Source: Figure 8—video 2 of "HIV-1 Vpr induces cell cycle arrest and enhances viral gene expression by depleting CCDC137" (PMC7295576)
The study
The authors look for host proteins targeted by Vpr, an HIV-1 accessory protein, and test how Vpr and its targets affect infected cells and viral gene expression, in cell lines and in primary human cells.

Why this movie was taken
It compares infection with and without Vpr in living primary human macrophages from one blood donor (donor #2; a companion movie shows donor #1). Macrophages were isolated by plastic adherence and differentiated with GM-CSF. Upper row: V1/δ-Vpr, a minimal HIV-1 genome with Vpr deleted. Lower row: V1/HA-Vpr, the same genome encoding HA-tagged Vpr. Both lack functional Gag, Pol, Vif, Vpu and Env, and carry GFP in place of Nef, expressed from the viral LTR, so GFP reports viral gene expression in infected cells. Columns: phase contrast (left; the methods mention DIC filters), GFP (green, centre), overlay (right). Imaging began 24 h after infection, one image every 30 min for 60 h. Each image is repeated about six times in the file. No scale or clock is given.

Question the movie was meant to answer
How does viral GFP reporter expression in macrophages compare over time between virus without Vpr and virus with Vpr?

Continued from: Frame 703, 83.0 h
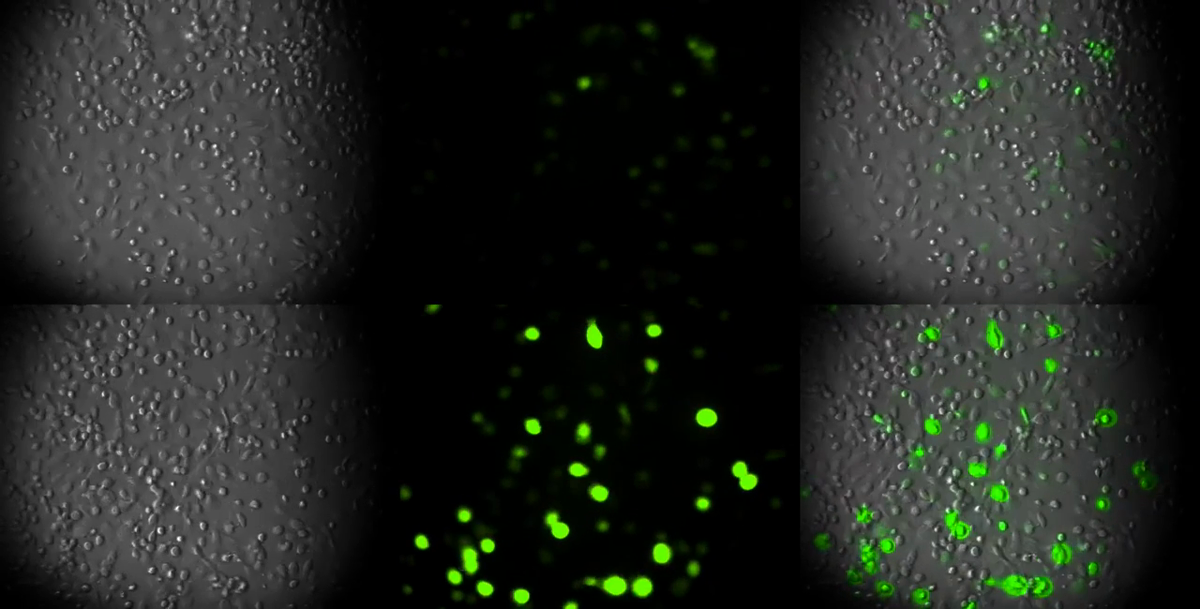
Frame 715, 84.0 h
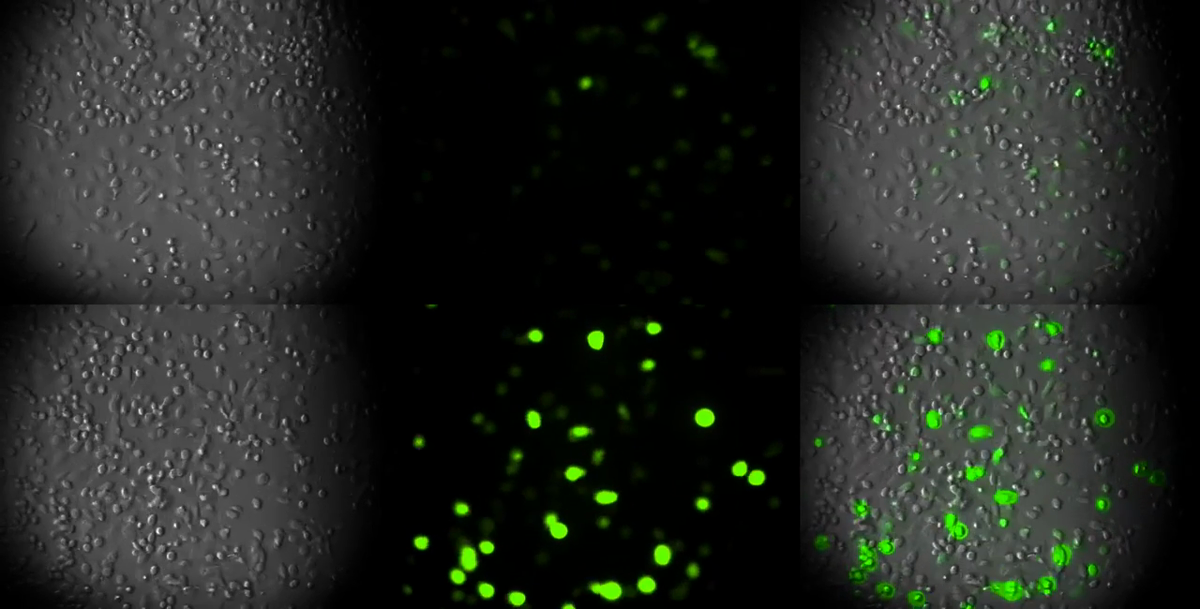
Macrophages carrying the Vpr-encoding virus reach the end of the movie, 84 h after infection, still strongly GFP-positive and still remodelling. The bright cell near the top now does absorb its stub, within about half an hour, and gathers at its lower end with little net movement, probably by actomyosin contraction; my retraction guess was premature rather than wrong. In the crowd's centre, one cell swings its long axis by roughly a right angle and another stretches from round to oval, probably as new fronts form. The pairs near the right and lower edges separate again, as expected of contacts without fusion.

Without Vpr, about 46 macrophages are detectably positive against 65 with Vpr, but only five are moderately bright against thirty. Across 60 h, Vpr goes with earlier and much brighter viral expression, and with somewhat more positive cells, without obvious loss of the brightest cells. That fits Vpr removing a host brake on viral expression, probably through ubiquitin-dependent degradation. The movie does not identify that target, and unequal infection could still account for some of the difference in number.

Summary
Primary macrophages host a single-round HIV-1 genome whose LTR drives GFP, so brightness reports viral expression in originally infected cells. At 24 h both cultures are essentially dark. With Vpr, one cell brightens from the start and others follow from about 27 h; about fifteen are clearly positive by 39 h, and many are intense by 54 h. Their staggered onset probably reflects differences in reverse transcription, integration and provirus activity, and the steep rises fit known Tat feedback. Later frames add positives, some by crawling in, and the brightest exceed the display range.

Without Vpr, faint positives increase gradually: about 10 are detectable at 46.7 h, 20 at 54.3 h, 30 at 64 h and 46 at 84 h. Nearly all stay dim. One central cell is an exception, climbing slowly from about 55 h until it matches a moderate Vpr expresser.

Strong expressers keep stretching, compacting and migrating, and touching cells generally separate again. Vpr is known to recruit host proteins to DCAF1–DDB1–CUL4 for destruction; removal of a brake on viral expression would explain the difference, but no target is visible.

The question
Macrophages infected with the Vpr-encoding virus express GFP earlier, somewhat more often and far more strongly. By 84 h, detectable cells number about 65 with Vpr and 46 without, but moderately bright ones number 30 and 5. Total GFP is still nearly ninefold higher with Vpr, an underestimate because of saturation. The gap in brightness per cell is therefore much larger than the gap in number, which unequal infection alone would not readily explain. Delay is not enough either: when the culture without Vpr reaches the number of positives seen with Vpr at 39 h, about 25 h later, far fewer are bright. The companion donor #1 movie shows the same direction, with a few bright cells without Vpr.

The movie answers the comparison clearly for this donor and field, assuming matched display settings, but not the mechanism. Published work from this study reports that Vpr degrades CCDC137 and that silencing CCDC137 raises viral expression [PMC7472745], and the donor #3 movie agrees: virus carrying shCCDC137 gives much brighter GFP than the control shRNA. Vpr also relieves silencing of unintegrated viral DNA by degrading SLF2 [PMC8118623], which these frames cannot separate from effects on integrated provirus. Infection levels are not measured.

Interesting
1. Dim and intense macrophages coexist with Vpr to the end. Vpr may raise the chance of Tat feedback engaging rather than expression uniformly, or provirus number and integration site may differ. The late riser without Vpr suggests the strong state is reachable but rare. The heterogeneity is clear; its cause is not. Test with single-cell RNA and proviral counts, and Vpr and target staining.

2. Strong expressers still crawl, reverse and retract, so high expression does not promptly disable motility. One cell stayed round and bright for about 20 h, moving only slowly, then crept about a cell-width along the lower edge, so prolonged rounding need not mean death. I am fairly confident of the motility, but not of Vpr's effect on it. Test by tracking positive and negative cells with a viability dye, using Vpr mutants that cannot bind DCAF1.

3. Both cultures, including GFP-negative cells, appear to shift from many spread or spindle shapes at 24 h to more compact, clumped ones later. This suggests a culture, maturation or imaging effect rather than Vpr. Confidence is moderate. Test with uninfected and unilluminated controls and automated shape measurement.

